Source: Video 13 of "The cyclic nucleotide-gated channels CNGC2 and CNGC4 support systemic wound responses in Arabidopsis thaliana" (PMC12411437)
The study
The authors wound a leaf or the main root of Arabidopsis plants and test, in mutants of the cyclic nucleotide-gated channel (CNGC) family, how distant, undamaged parts of the plant respond, using defence gene expression and calcium imaging.

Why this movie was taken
It is a higher-magnification view of one leaf of a cngc4-1 mutant seedling, grown about 2 weeks on gel medium; companion movies show wild type and cngc2-1. The main root was crushed with tweezers; the leaf itself was not wounded. The plant expresses the calcium sensor GCaMP3 throughout (green, brighter when calcium rises; see colour bar). Single panel, widefield fluorescence, one image every 2 s; the printed clock (min:s) runs from 00:00 to 03:58. The methods describe recording from 1 min before wounding, but the wounding moment is not marked in the two frames seen. Brightness was raised linearly for viewing. Scale bar 500 µm.

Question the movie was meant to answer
Does calcium change in this leaf after the root is wounded, and if so when and where?

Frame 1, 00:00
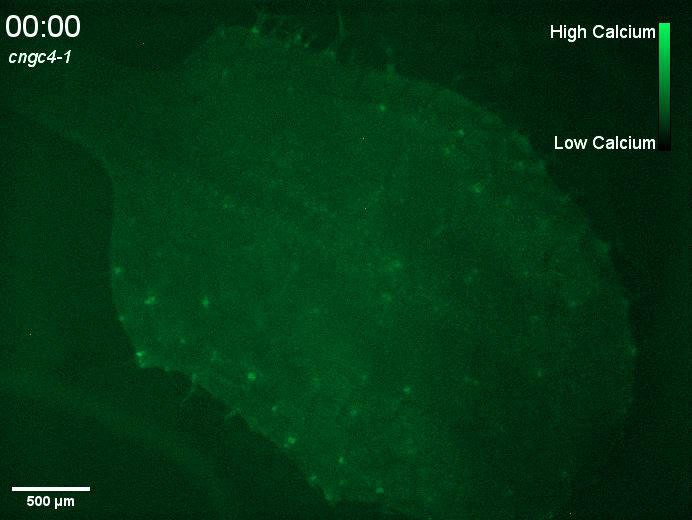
This leaf sits at the receiving end of a root-to-shoot alarm system. Its petiole connects the veins of the blade to the stem and the root, so damage far away can reach it without the leaf being touched. Resting plant cells keep cytosolic calcium near 100 nM, far below the cell wall space and vacuole, using pumps and exchangers, so opening a channel lets calcium rush in. In wild-type Arabidopsis, wounding is known to send calcium waves along the vasculature, largely dependent on glutamate receptor-like channels, and these help switch on jasmonate defences in distant leaves. CNGC4 can assemble with CNGC2 into a plasma membrane calcium channel; the experiment asks whether this leaf, lacking normal CNGC4 function, still responds to root crushing.

At 00:00 the leaf appears to be at rest, and probably unwounded if the recording includes the stated pre-wound minute. GCaMP3 is dim and fairly even across the petiole and blade, and neither the midrib nor side veins stand out as active routes. Scattered brighter points, about the size of one or a few cells, could be spontaneously active cells, guard cells or trichome bases rich in sensor, or autofluorescence; one frame cannot separate these. Trichomes project from the margin.

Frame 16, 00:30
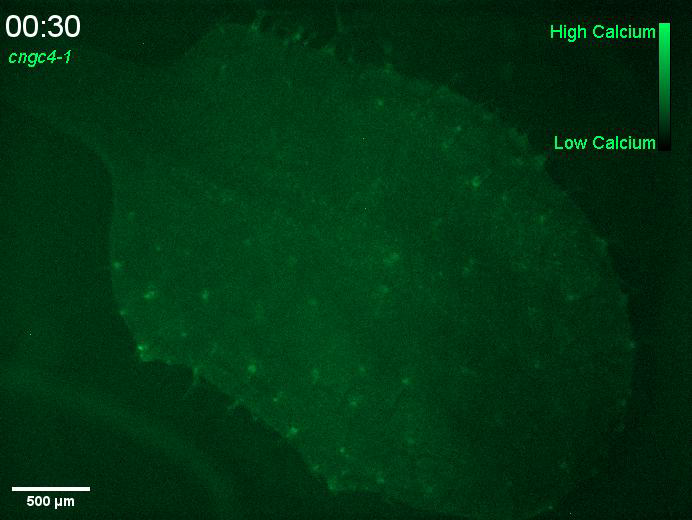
The leaf stays at rest through these 30 seconds: GCaMP3 remains dim and even in the petiole and blade, and no rise enters along the midrib or spreads from a side vein. If the recording includes the stated pre-wound minute, the root is still intact, so this quiet is the mutant's baseline and says nothing yet about whether it can respond. It does show that losing normal CNGC4 function does not leave this leaf with obvious spontaneous calcium waves over this period.

The scattered bright points mostly keep their places, and none sets off its neighbours. That weakens the idea of brief spontaneous calcium spikes and favours lasting features, probably sensor-rich cells such as guard cells or trichome bases, or autofluorescence; a few cells with steadily raised calcium remain possible. Small differences in their brightness could come from the leaf's slight drift through focus.

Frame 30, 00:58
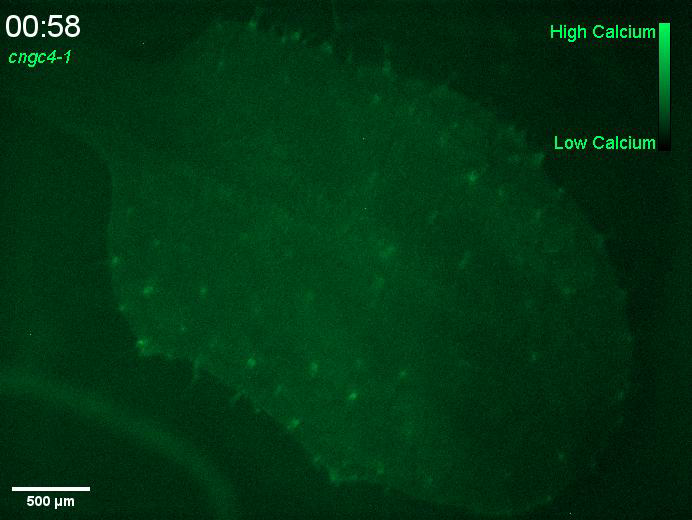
The leaf is still quiet as the first minute ends: GCaMP3 has not risen along the petiole, midrib or side veins, and no front crosses the blade. If the stated pre-wound minute is included, this completes the baseline, with crushing due about now, so the mutant's response remains untested.

A few single points change, but separately: one near the lower margin brightens from about 00:48 while others nearby fade, and none recruits its neighbours. A shared wound signal should reach connected cells in sequence, so a slow shift of the leaf through focus is the likelier cause, though a local calcium rise in that one spot is possible.

The out-of-focus, strand-like organ beside the leaf, perhaps a petiole or root, brightens gradually over these 28 seconds. That could be calcium rising there, or the organ moving toward focus as the plant shifts. Nothing matching it appears in this leaf, so it is not evidence that a signal has arrived here.

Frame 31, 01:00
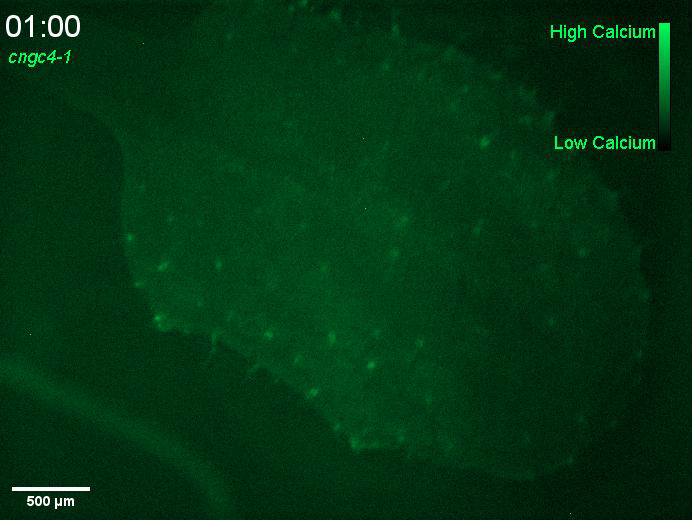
The plant has probably just been handled: the whole leaf jumps about 200 µm within 2 s, with a slight turn, far faster than growth or turgor could move a leaf. The neighbouring strand hardly moves, so this is not simply the stage or camera shifting. Tweezers gripping the root and tugging the shoot fit well, and the timing matches the stated one-minute baseline, so root crushing probably begins around now, though the root is out of view.

The leaf has not answered yet. GCaMP3 stays dim along the petiole end, midrib and side veins. That is no sign of a defect in the mutant: wound calcium waves reported in other Arabidopsis work travel at up to about a millimetre per second, so a signal from the root would need longer to arrive.

The bright points travel with the blade and keep their pattern and approximate brightness, supporting lasting features of the tissue. The tug itself triggers no visible calcium rise in this first frame.

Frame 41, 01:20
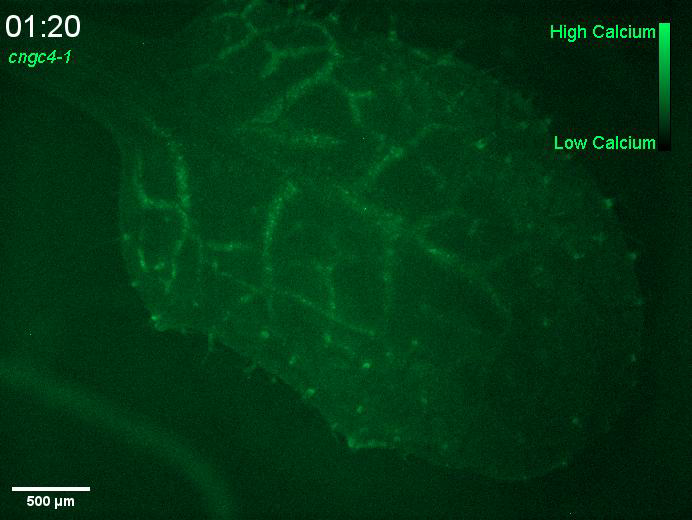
The alarm has reached this untouched leaf: calcium is rising along its veins, so normal CNGC4 function is not essential for a root-derived signal to arrive. GCaMP3 stays at rest through 01:10, rises faintly in several side veins at 01:12 and clearly by 01:14, so the first response comes about 12 s after the presumed handling. That delay and the vein-restricted pattern favour a travelling wound signal over a direct effect of the tug.

The first segments, from beside the petiole end to about 1.3 mm farther into the blade, begin within about 2 s of one another. The trigger therefore probably enters at 0.5 mm/s or more by a route that does not show, perhaps the midrib, whose proximal stretch stays dim, possibly because its active cells lie deep. The visible rise then moves into finer veins and marginal loops by 01:20, its leading edge advancing at roughly 0.1 mm/s. Vascular calcium waves in other Arabidopsis work run at about 0.1–0.5 mm/s (PMC9586480). The tissue between veins and most of the blade tip have not joined.

Other work suggests that pressure changes or wound chemicals such as glutamate, carried in the vasculature, open glutamate receptor-like channels; that probably happens here. Whether the response is weaker or slower than wild type cannot be judged from this movie.

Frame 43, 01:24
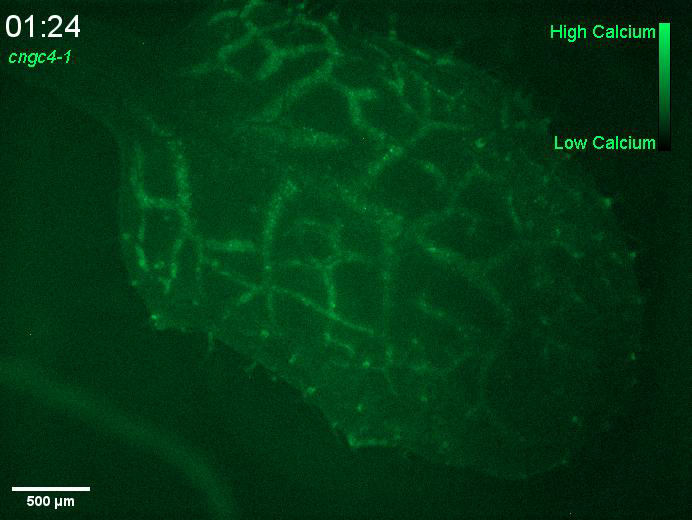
The calcium signal is now filling the leaf's fine vein network and nearing the tip, so the mutant's response is a spreading wave rather than an isolated flash in the large veins. Over 4 s, GCaMP3 brightens in minor veins enclosed by already active ones, and faint loops appear in the distal blade. One side branch lengthens until it meets an active junction by 01:24, showing that the signal enters closed loops from more than one side.

The front gains very roughly 300–500 µm, keeping its earlier pace of about 0.1 mm/s. Simple diffusion of a small molecule would cover well under 100 µm in that time, so bulk flow in the xylem or a self-renewing relay between cells probably carries it.

The islands of tissue between veins stay dim, which suggests that the trigger or the responsive channels are concentrated around the vasculature. The earliest veins remain raised, with no clear recovery yet; distal veins are weaker, probably because their rise has only begun.

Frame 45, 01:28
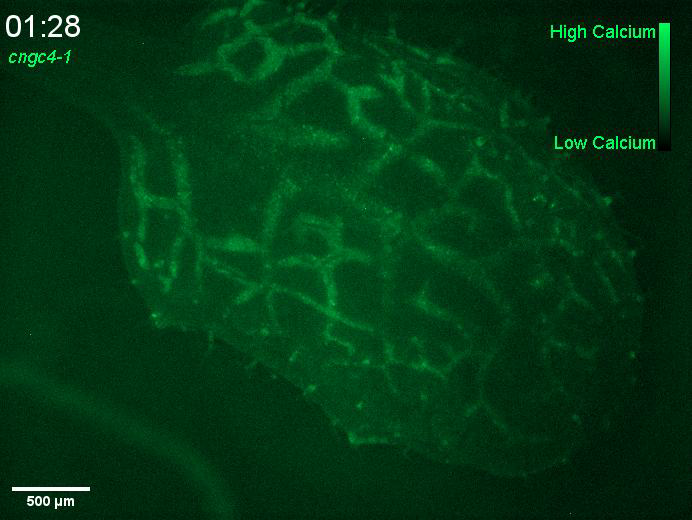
The calcium wave has reached fine veins near the distal margin, so most of this leaf's vein network has now been recruited about 28 s after the presumed root crushing. Short minor-vein segments near the tip brighten in GCaMP3 by 01:26 and strengthen by 01:28, and a forked veinlet toward the lower tip lights up beyond its loop. Many distal segments appear almost together and unconnected. That suggests the trigger arrives through parallel vascular paths, with connecting cells perhaps too deep or too weak to see, rather than passing along one visible chain.

Behind the front, the signal widens: several minor veins, including a loop near the upper margin, become thicker bands. Calcium is probably rising in cells flanking the vascular strand, such as bundle sheath or adjacent mesophyll, though scattered light from brighter deep cells could add width. The islands' centres stay dim. The earliest veins have already begun to recover: the vein beside the petiole end and a side vein near the midrib peaked at about 01:22 and have lost roughly a tenth and a quarter of their rise, while neighbouring veins are still gaining.

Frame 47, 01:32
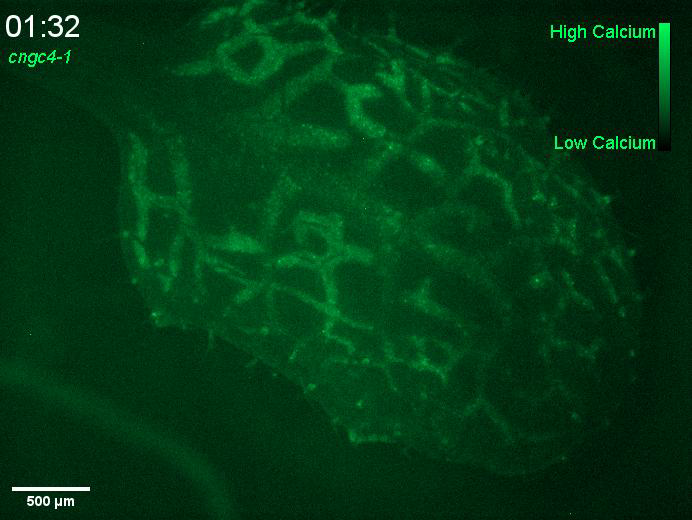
The calcium wave is now rising and recovering in different parts of the leaf at once. Near the distal margin, short minor-vein segments keep brightening in GCaMP3 through 01:32. Several links recruited early are fading, including the vein beside the petiole end, the oblique vein near the midrib and the long branch across the lower blade. This continues the recovery that began by 01:28: neighbouring veins stay bright or gain signal, so a general loss of focus or light does not explain it. Those cells are probably clearing calcium with pumps and exchangers after the inflow slows.

The signal is also shifting outward into the finest veins. The hooked veinlets and the ring near the upper margin have become broad, fairly even bands, and a curled veinlet in the mid-blade strengthens while its feeder softens. Cells flanking these strands are probably joining, perhaps as the trigger leaks from the xylem where fine veins end. The spread remains short-range, since the islands' centres still stay dim.

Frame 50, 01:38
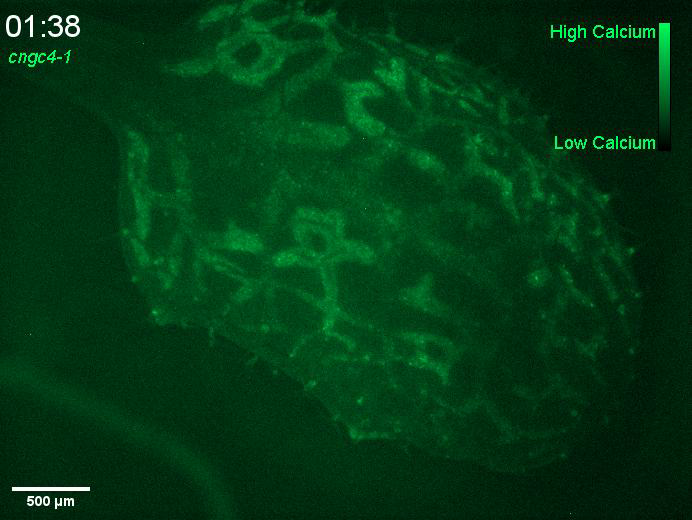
The calcium response is moving from along the veins to outward from them. Between 01:32 and 01:38, GCaMP3 bands thicken around fine veins: the ring near the upper margin narrows its dark centre, the mid-blade curl closes further around its small island, and marginal segments broaden. The gain is only about 10–20 µm on each side in 6 s, or 2–3 µm/s, which is about 30–50 times slower than the earlier advance through the network. In other Arabidopsis work, wound signals likewise split into a vascular wave and a wave leaving the veins that is 10–100 times slower and decelerates, as expected of diffusing amino acids (PMC9586480). A short cell-to-cell relay could also manage this speed. Loss of focus is not a full explanation, since bright points and thin marginal segments stay sharp.

Meanwhile the connecting veins keep recovering: the junction below the upper hooked veinlet and the long lower-blade branch fade, and the forked veinlet near the tip weakens. In the curl, a dim line lies between brighter flanks, suggesting that cells beside the vein now carry much of the signal. Larger islands remain dim, so the outward spread probably weakens with distance.

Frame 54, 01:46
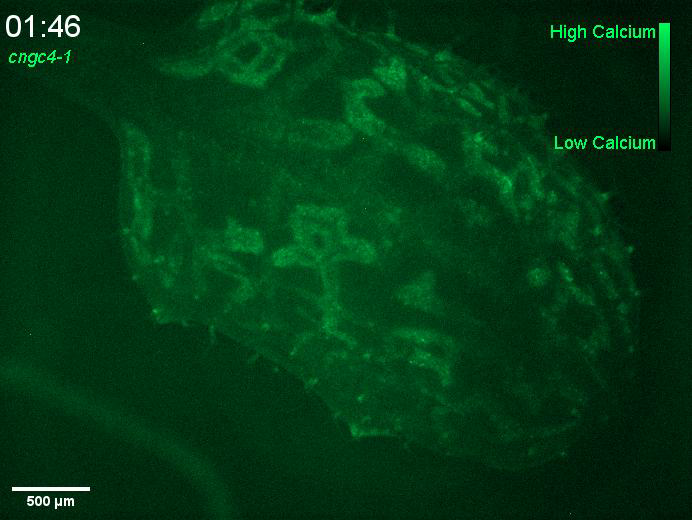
The calcium response is now hollowing out: cells along the vein are recovering while cells farther out stay raised. By 01:46, a dim line separates the inner and outer GCaMP3 bands of the ring near the upper margin, and a similar split appears in the marginal vein beside the petiole. The mid-blade curl keeps its dim line as its small island nearly closes. Each cell therefore seems to rise and recover in turn. Scattered light from a deep vein would leave the centre brightest, so this supports real recruitment of flanking cells.

The outer edge is slow: most sides of the triangular mid-blade patch and the curl gain about 10–20 µm in 8 s, roughly 2 µm/s, with one corner of the triangle gaining about 30 µm. The hooked veinlet dims as it broadens, as expected if a diffusing trigger is being diluted, though a weakening relay would look alike.

The links beside the petiole and the long lower-blade branch have lost roughly half or more of their rise, while segments near the upper distal margin remain bright or thicken, so distal recovery lags.

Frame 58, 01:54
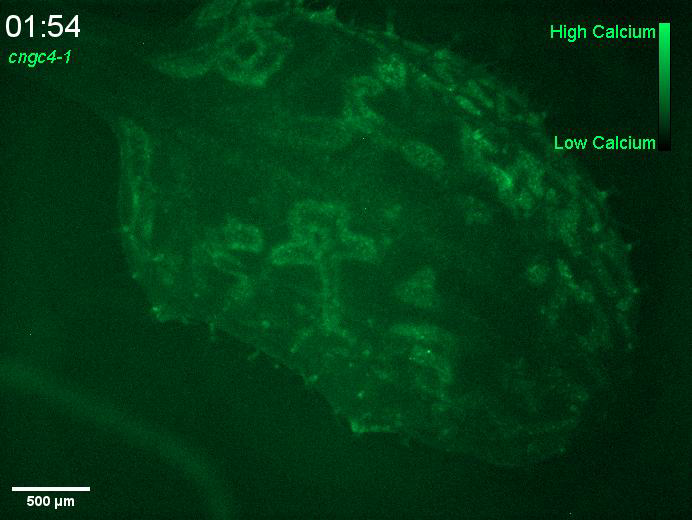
The calcium response has become a set of hollow fronts: recovery is spreading outward from the veins and catching up with a rise that has nearly stalled. By 01:54, GCaMP3 outlines the mid-blade curl, and its stalk has split into two parallel lines. Patches that were solid at 01:46 now have dimmer centres, including the block toward the petiole, the oval below the hooked veinlet and, faintly, the triangle. Outer edges of the curl gain only about 10–15 µm in 8 s, slower than before.

This pattern informs the mechanism. A trigger leaking from a vein should stay most concentrated beside it, yet those cells recover first. They have probably adapted, through channel desensitisation and active calcium removal, or the trigger is being cleared there. A relay leaving briefly refractory cells behind would look similar.

The hooked veinlet and its neighbouring loop fade, whereas the band near the upper distal margin stays bright and fills in beside itself, so distal cells still lag.

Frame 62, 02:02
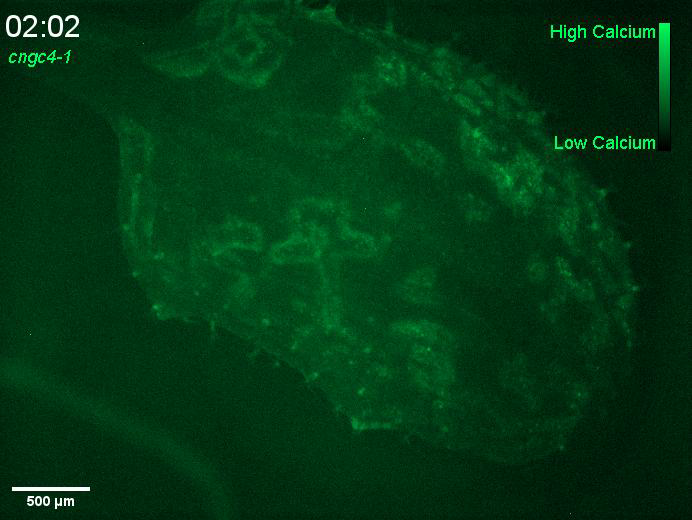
The outward calcium wave is dying out in the middle of the blade, while tissue near the upper distal margin is still going through its outward phase. By 02:02, the side lobes of the mid-blade curl have become GCaMP3 outlines around dim interiors, and the block toward the petiole is an open rim. Their outer edges have moved at most about 10 µm in 8 s, so recovery is closing on a stalled front. The rims are only about 40–50 µm wide, probably one to a few cells that rose last and have yet to clear their calcium. The triangle, the oval and the hooked veinlet are fading without filling the islands around them. The exception is the small island inside the curl, which is still rising: signal closing on it from all sides has filled it, as expected where leaked trigger converges.

A fully self-renewing relay should keep crossing responsive tissue, so this stall favours a trigger diluted or removed below threshold, although less responsive island cells could also stop it.

Near the upper distal margin, separate streaks have merged into a broad, still bright patch, repeating the earlier mid-blade spread with a delay. In the lower distal blade, two parallel bands are likewise joining into one rounded patch.

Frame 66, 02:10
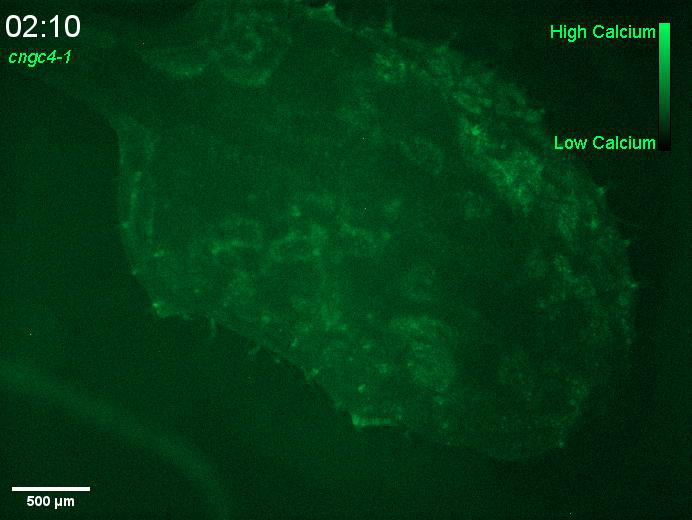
The middle of the blade is now mostly recovering, with no renewed outward wave. The GCaMP3 rims around the mid-blade curl fade in place and break into short pieces between 02:02 and 02:10, and the paired lines of its stalk blur into a faint strip. Because their outer edges barely advance, this supports the stall noted at 02:02. The last cells to rise, now including those in the curl's small central island, are probably pumping calcium out of the cytosol at slightly different times. GCaMP3 releases calcium within about a second or so, so a fade over several seconds mainly reports the cells' own clearance.

The triangular patch follows the same course later, fading from its centre to a weak ring, while the oval keeps only a thin outline. The upper distal patch stays bright but hardly spreads at its outer edge; instead a pocket within it is still filling in. The rounded patch in the lower distal blade is filling in the same way while its oldest band fades. There the last rises are inward, into tissue already surrounded by signal, so the outward phase may also be stalling. Recovery remains local, which argues against a general loss of focus or light.

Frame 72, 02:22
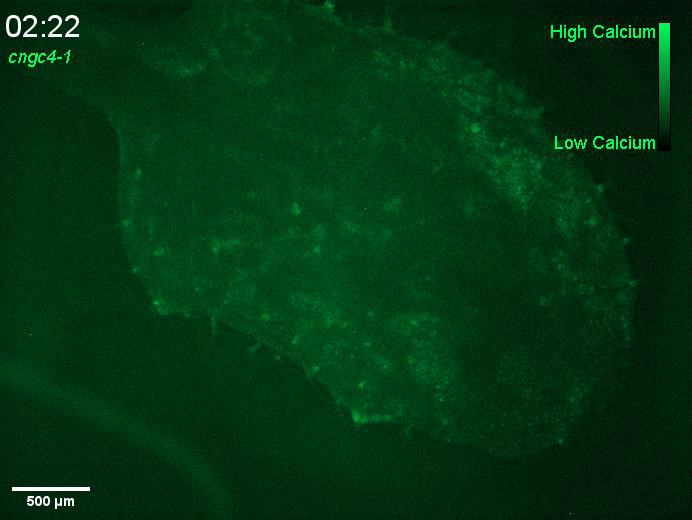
The leaf is now mainly clearing calcium, and most of the delayed distal tissue has joined the recovery. In the mid-blade, the last GCaMP3 rims shrink between 02:10 and 02:22 to short scraps and separate points, and the thin oval below the upper margin is nearly gone by 02:18. The paired arcs beside the petiole end also fade in place. No outer edge advances and no vein lights again, so one wave has passed without a visible repeat. The trigger has probably fallen below threshold, or the cells are still refractory.

The upper distal patch dims more slowly and turns grainy without spreading, which supports the stall suspected at 02:10. Neighbouring cells there probably clear calcium at different rates, through pumps and exchangers that should not depend on CNGC4. The last tissue to peak lies inside the distal patches: a pocket in the upper one and the middle of the rounded patch in the lower distal blade still gain slightly until about 02:22, after the bands around them have faded by half or more. Cells in these pockets were reached last and so recover last. Some remaining points are probably the lasting bright features seen before the wave, rather than cells still responding.

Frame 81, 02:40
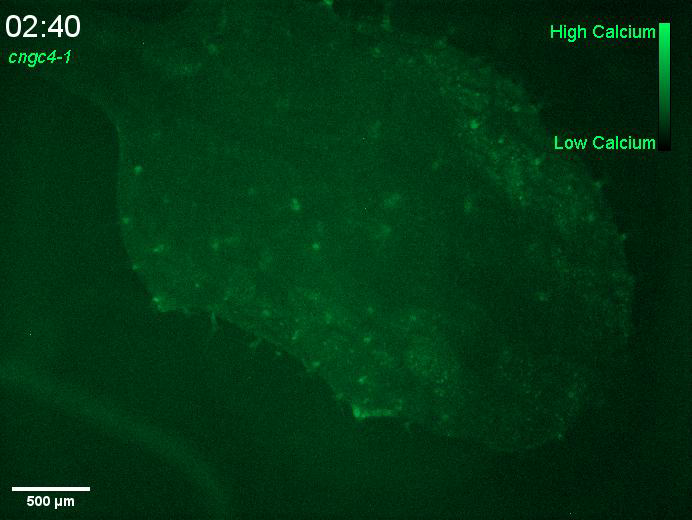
The leaf is in the slow tail of its recovery, and the distal blade is the last part still clearing calcium. Between 02:22 and 02:40 the upper distal patch dims and breaks into separate grains, but its edges do not advance, which confirms that its outward phase has stalled. Parts of this region have now stayed raised for about a minute, whereas the early veins near the petiole recovered within roughly 30 s. Distal cells may remove calcium more slowly, or the trigger may linger where fine veins end near the margin; the movie cannot separate these.

In the mid-blade, the remaining strip of GCaMP3 signal fades to a few points, and the arcs beside the petiole end almost vanish. The rounded patch in the lower distal blade also weakens, leaving a faint, uneven outline. The persistent bright points stay sharp as the patches fade, so loss of focus is an unlikely cause. No vein lights again, so there is still no second wave.

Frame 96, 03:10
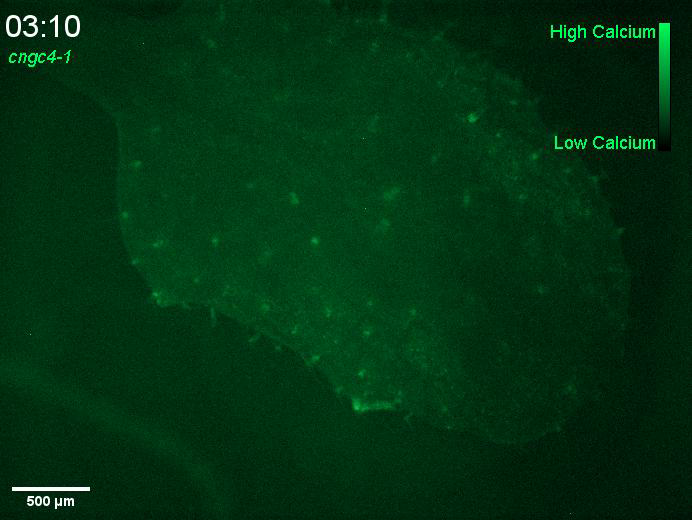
The leaf has almost completed its calcium recovery, about two minutes after the presumed root crushing. Between 02:40 and 03:10 the upper distal patch loses most of its GCaMP3 grains and becomes a faint haze, while the rounded patch in the lower distal blade blurs into its surroundings. Both fade gradually and in place, far more slowly than the wave rose. Calcium entry and removal are probably nearly back in balance there, with a few cells still clearing a small excess.

The isolated points scattered across the blade stay bright as the patches vanish, so bleaching or loss of focus explains little of the fade. It also supports reading most of them as lasting features, not cells still responding.

No vein lights again, so the visible response remains a single transient wave. In other work, wound calcium signals feed into jasmonate production and defence gene expression, which can outlast the calcium rise; this movie cannot show whether that follows here.

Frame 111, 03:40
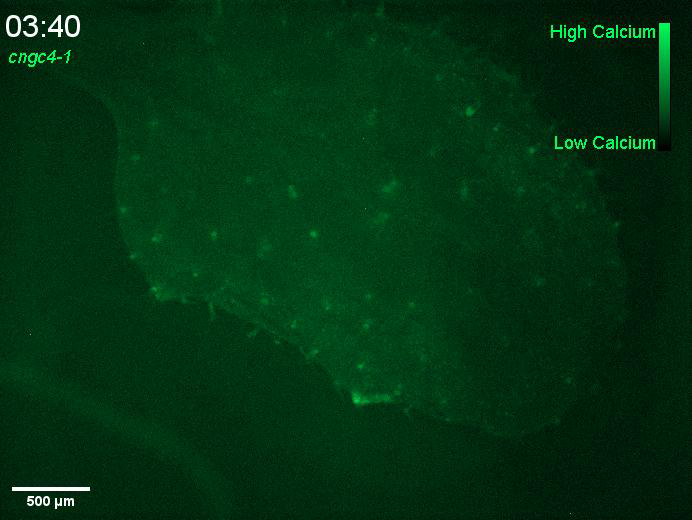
The leaf's calcium is now close to rest, about 2 min 40 s after the presumed root crushing. The lower distal patch can no longer be told from its surroundings by about 03:30, and the upper distal tissue loses most of its remaining GCaMP3 grain, leaving at most a trace near the margin. Calcium entry and removal therefore seem nearly rebalanced across the blade, so normal CNGC4 function is not essential for ending the response either.

No vein lights again, and the bright points persist as they did before the wave. The trigger has probably gone, or the cells remain refractory; only a second wound could separate these.

The blade also shifts gradually by about 40 µm while the neighbouring strand stays put. The leaf was already drifting the same way, at a similar 1–2 µm/s, before it was handled, so this is a steady movement, perhaps slow bending of the petiole, and neither a response to the wound nor settling after the tug explains it well. Some points soften as it moves, so a small focus change may exaggerate the last of the fade.

